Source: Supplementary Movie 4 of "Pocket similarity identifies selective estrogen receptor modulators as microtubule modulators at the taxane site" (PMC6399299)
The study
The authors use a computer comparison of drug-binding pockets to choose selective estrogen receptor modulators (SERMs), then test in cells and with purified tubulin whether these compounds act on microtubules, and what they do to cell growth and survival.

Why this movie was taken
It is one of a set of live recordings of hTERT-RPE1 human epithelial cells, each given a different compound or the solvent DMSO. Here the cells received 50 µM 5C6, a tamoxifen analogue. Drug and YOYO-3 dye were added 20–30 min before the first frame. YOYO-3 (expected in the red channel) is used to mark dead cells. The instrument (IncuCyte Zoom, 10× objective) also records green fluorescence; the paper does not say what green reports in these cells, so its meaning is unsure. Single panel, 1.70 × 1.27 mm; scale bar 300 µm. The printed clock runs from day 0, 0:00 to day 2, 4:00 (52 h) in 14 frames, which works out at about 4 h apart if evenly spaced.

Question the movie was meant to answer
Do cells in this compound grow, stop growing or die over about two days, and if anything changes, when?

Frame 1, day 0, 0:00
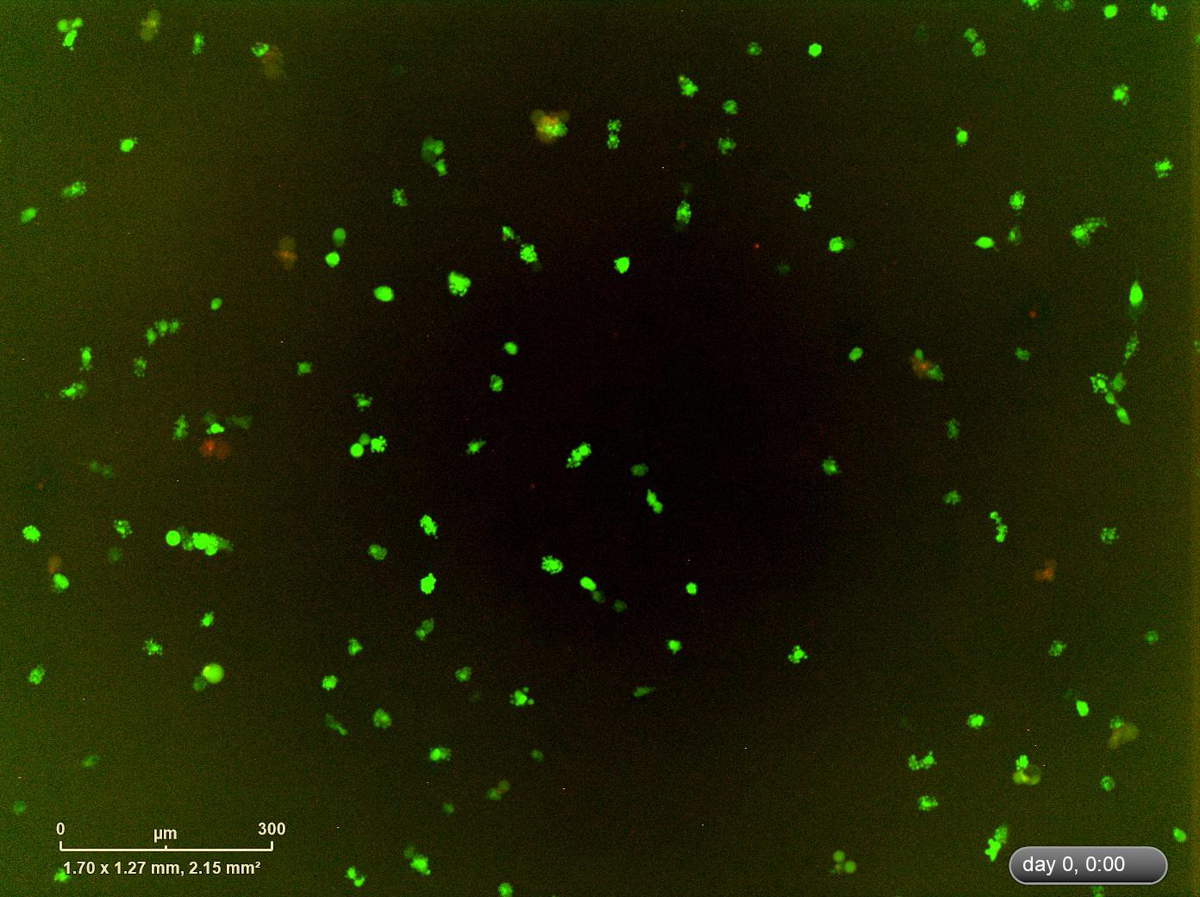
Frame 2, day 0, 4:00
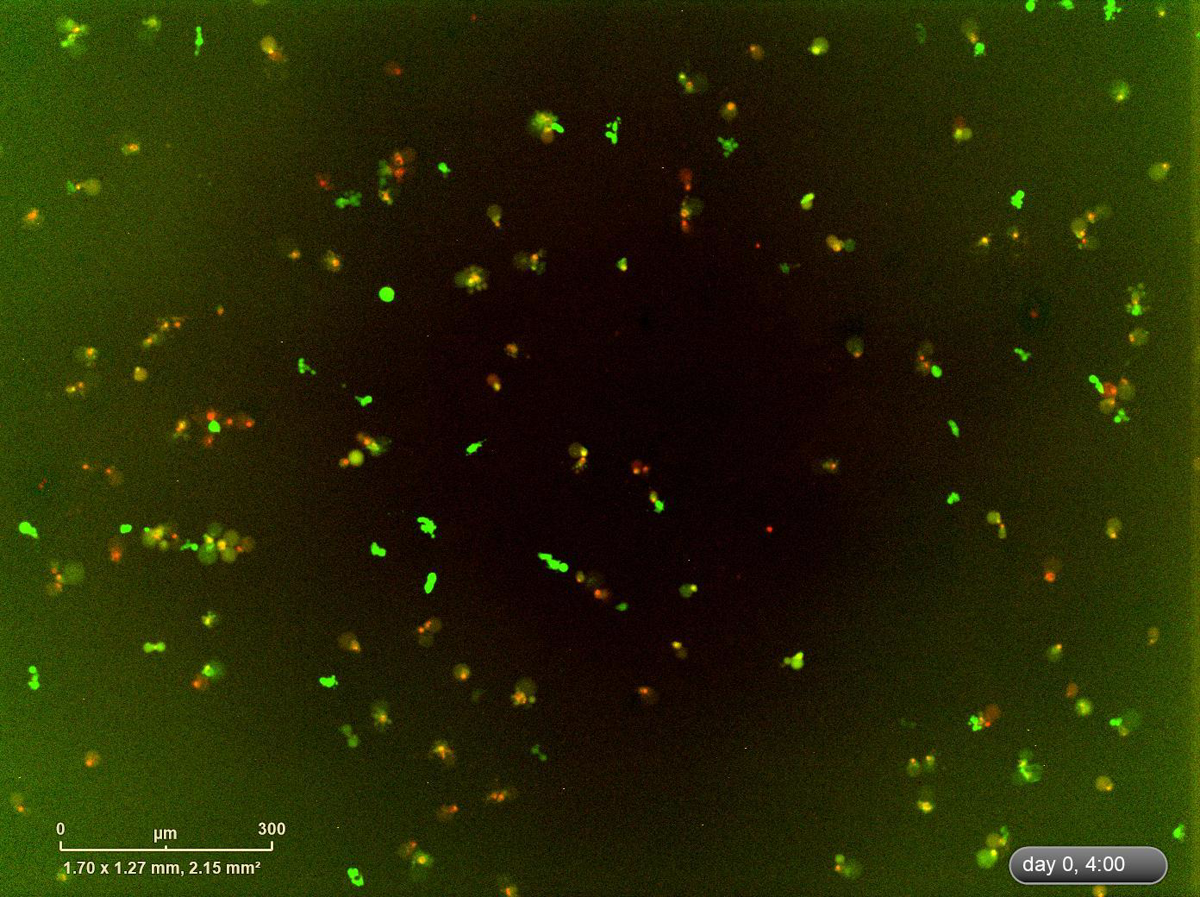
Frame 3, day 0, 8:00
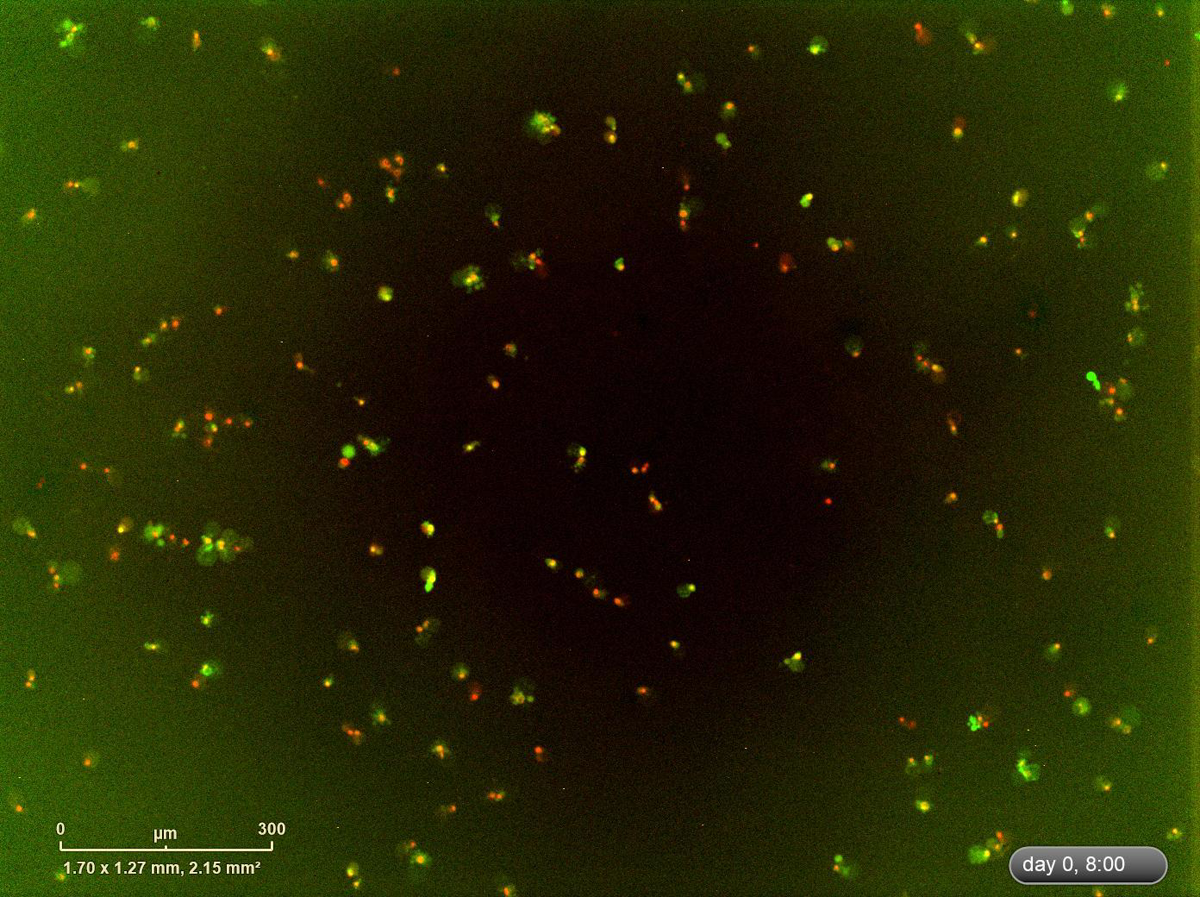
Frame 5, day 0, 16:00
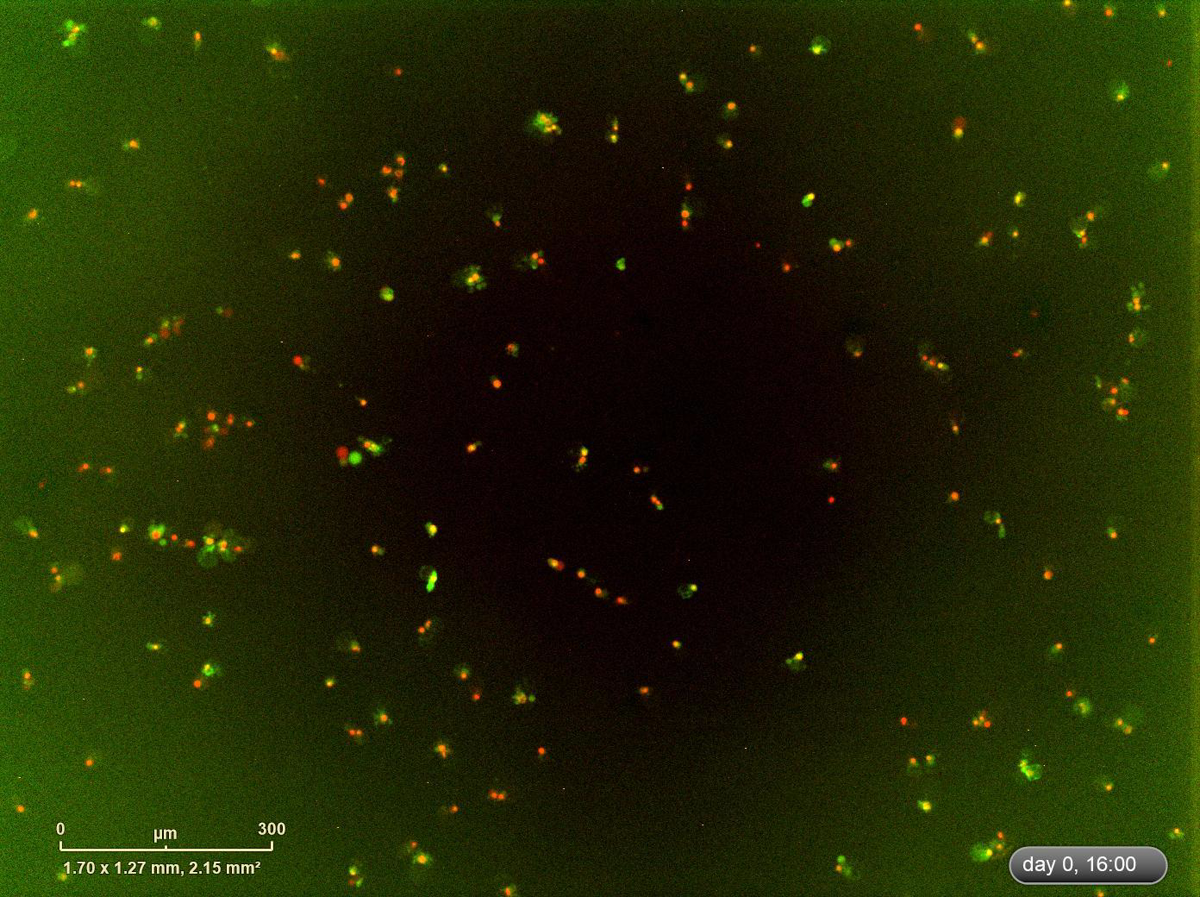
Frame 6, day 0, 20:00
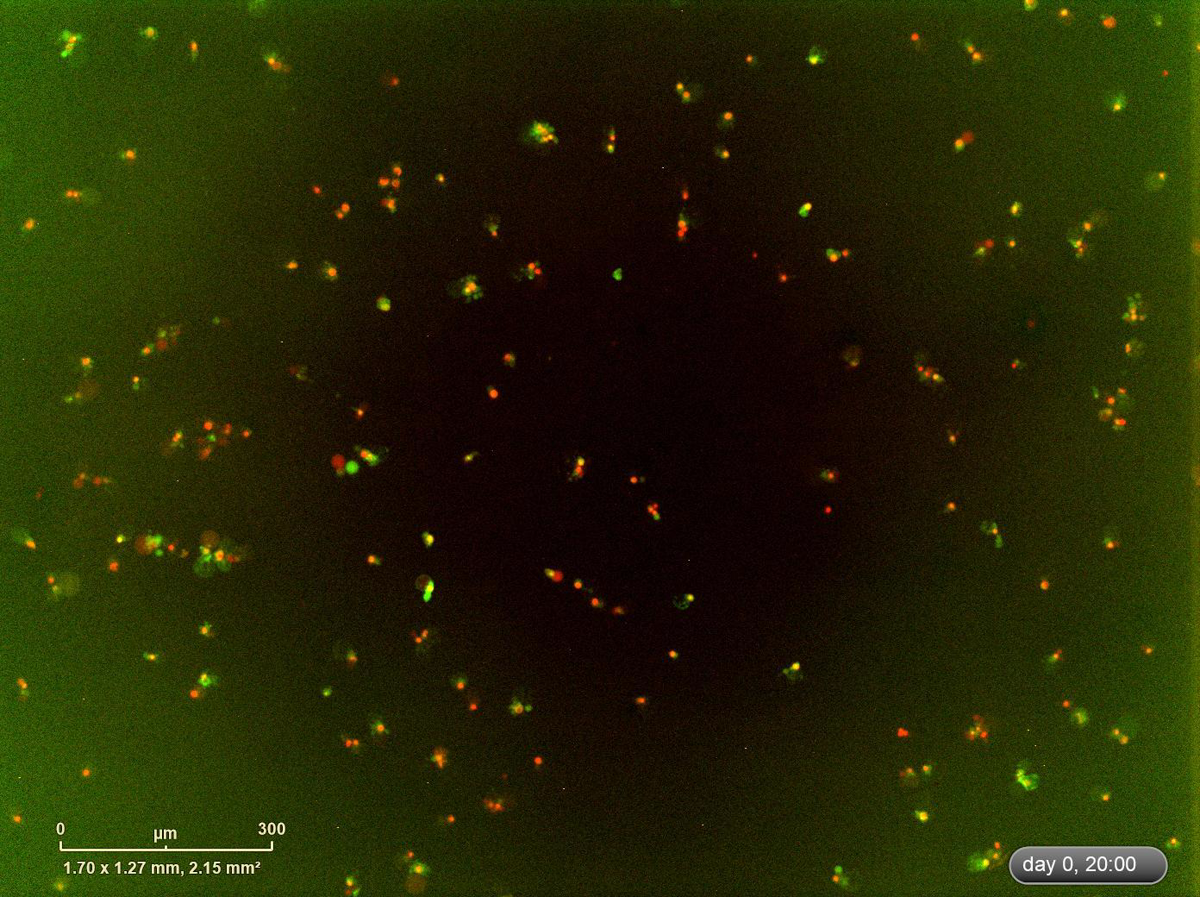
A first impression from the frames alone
The earliest-dead cells seem to go from broad to compact to broad again in YOYO-3. Seen: a few cells are already YOYO-3-positive at 0:00, and their stain is broad, dim and double-lobed, not a tight spot. By 4-8 h the stain at about the same places is compact, and it stays compact to about 20 h. By 28-32 h the upper-left one is again a broad, dim balloon. The notes describe late broadening in many corpses but do not join it to this early broad phase. Inference: the first broad stain may be cytoplasmic RNA or a swollen nucleus stained at first dye entry. The nucleus would then shrink, and chromatin would loosen a day later. If so, broad YOYO-3 has two meanings, recently permeable or long dead, and a single late snapshot could misjudge time of death. Linking across 4 h gaps is the weak point, since neighbours lie close.

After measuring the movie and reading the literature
Dead-cell dye spreads, tightens, then spreads again
In 53 of 80 drug-killed human cells that first took up a dead-cell dye between 0 and 4 hours, the dye patch was broad at first, tightened within hours and later became broad again, so broad stain alone need not mean a long-dead cell.

What could not be tested comes first. There is no RNase step, histone label or sampling finer than 4 h, so the dye's target cannot be named, and no random-window control was run for neighbours entering the measuring windows.

YOYO-3 enters cells whose membrane has failed. The first reader saw the earliest corpses go broad, tight, then broad. One of them clearly does: the isolated upper-left corpse covers 581 px at 0 h, 150-192 px from 4 to 20 h and 394-467 px from 24 to 32 h, with dim lobes beside a bright core at the start. As a group, however, the cells red at 0 h do not support the claim: 3 of 17 complete the cycle, 10 of 21 shrink, and their total red rises. The named pair is not established.

The sequence is best supported in cells first red at 4 h: 53 of 80 meet a strict full-cycle rule, 74 of 79 shrink, and 71 of 79 are later larger again. The related compound 5C7 repeats it, by eye and in 50 of 96 cells first red at 4-24 h. Not every 5C7 group tightens: 18 of 29 first red at 12 h shrink (p 0.056), and those first red at 16 h mostly grow. Lasofoxifene shows tightening in 12 of 14 cells first red at 16 h but the full cycle in only 26 of 107. Solvent, raloxifene and OB7 have too few deaths to test.

In the 4 h group total red falls in 49 of 54 unsaturated cells, which argues against simple nuclear shrinkage. Dye outside the nucleus that is then lost fits best. RNA is a guess: in the named lobe green disappears with red, so the whole blister may have emptied or collapsed. The late spread may be loosening chromatin, also untested; it re-covers 57% of the first lobe but extends beyond it.

The second spread may not follow corpse age. In 5C7, groups first red between 4 and 20 h broaden around 24-28 h, near an image jump shared by the 5C6, 5C7 and DMSO movies but not lasofoxifene or raloxifene. Drug exposure time or plate disturbance could set it.

The source figures and passages opened give counts, not stain shape; Supplementary Fig. 6 was read by legend only because calls ran out. The nearest paper opened concerns diffuse trypan-blue cells, with another cause and time scale. What remains is modest: broad YOYO-3 stain can occur both soon after dye entry and a day later. Dead-cell counts are not challenged by this.

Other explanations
1. Swollen nucleus that shrinks. For: peak rises as area falls. Against: separate core and lobes in the named corpse; total red falls in 49 of 54. About 20%; needs a histone label.
2. Neighbour swap or neighbours entering windows. For: clumps contaminate windows and no random-window control was run; could inflate the late rise. Against: isolated corpse, 74 of 79 shrinking, 5C7 balloons seen by eye. About 10% as general cause.
3. Local defocus, or collapse/detachment of a blister rather than stain loss. For: lobes are soft, green falls with red in the named lobe. Against: sharp neighbours, total red falls. About 20%; it may add to the early phase.
4. Second broadening set by exposure time or a plate event, not corpse age. For: 5C7 groups first red at 4-20 h have medians that rise around frames 7-8, so the lag shortens from about 5 to 2 frames; the same image jump at frames 5>6>7 (-7 to -10, +16 to +18 px) occurs in 5C6, 5C7 and DMSO but not LAS or RAL, and LAS re-broadens little. Against: 5C7 first red at 24 h (n=7) broadens two frames later; LAS is a different compound. About 45% for some contribution.
5. Display scaling or bleaching: background red varies by a few levels, while core and lobe change in opposite senses in one corpse. About 3%.

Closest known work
Nearest paper opened: PMC6980413 (passages). Same: dead cells can look compact or diffuse, and this affects counting. Different: trypan blue ruptures Jurkat cells on contact; PI-stained cells stay compact; no broad-compact-broad course. Left as new: the per-cell sequence over two days and the shared timing of the second spread. PMC6399299 (opened): source, counts only. Not opened, abstracts only: PMC3599614 (SYTO 13/Hoechst time-lapse over 6 h), PMC4372376 (PI assay misclassifies oncosis). Established knowledge, not tested or retrieved here: such dyes also bind RNA; necrotic nuclei go from pyknosis to karyolysis.

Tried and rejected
Field-wide broad/bright red areas: broad-dim falls 2061 > 889 px (4-12 h) and rises to 13,713 (44 h) in 5C6, but green bleed-through fills this metric in live-cell movies, so it is no control. Low-threshold groups caught live green cells (LAS peaks 35-42); replaced by red >90, >55 for 5C6 at 0 h. First field-wide script printed nothing. Blister masks: C red 17 > 11 > 19 agrees; D red 6 > 8 > 7 > 15 does NOT show early loss, so my visual impression of D is dropped. Sharpness falls with loss of green and cannot separate focus from content. OB7 registration failed.

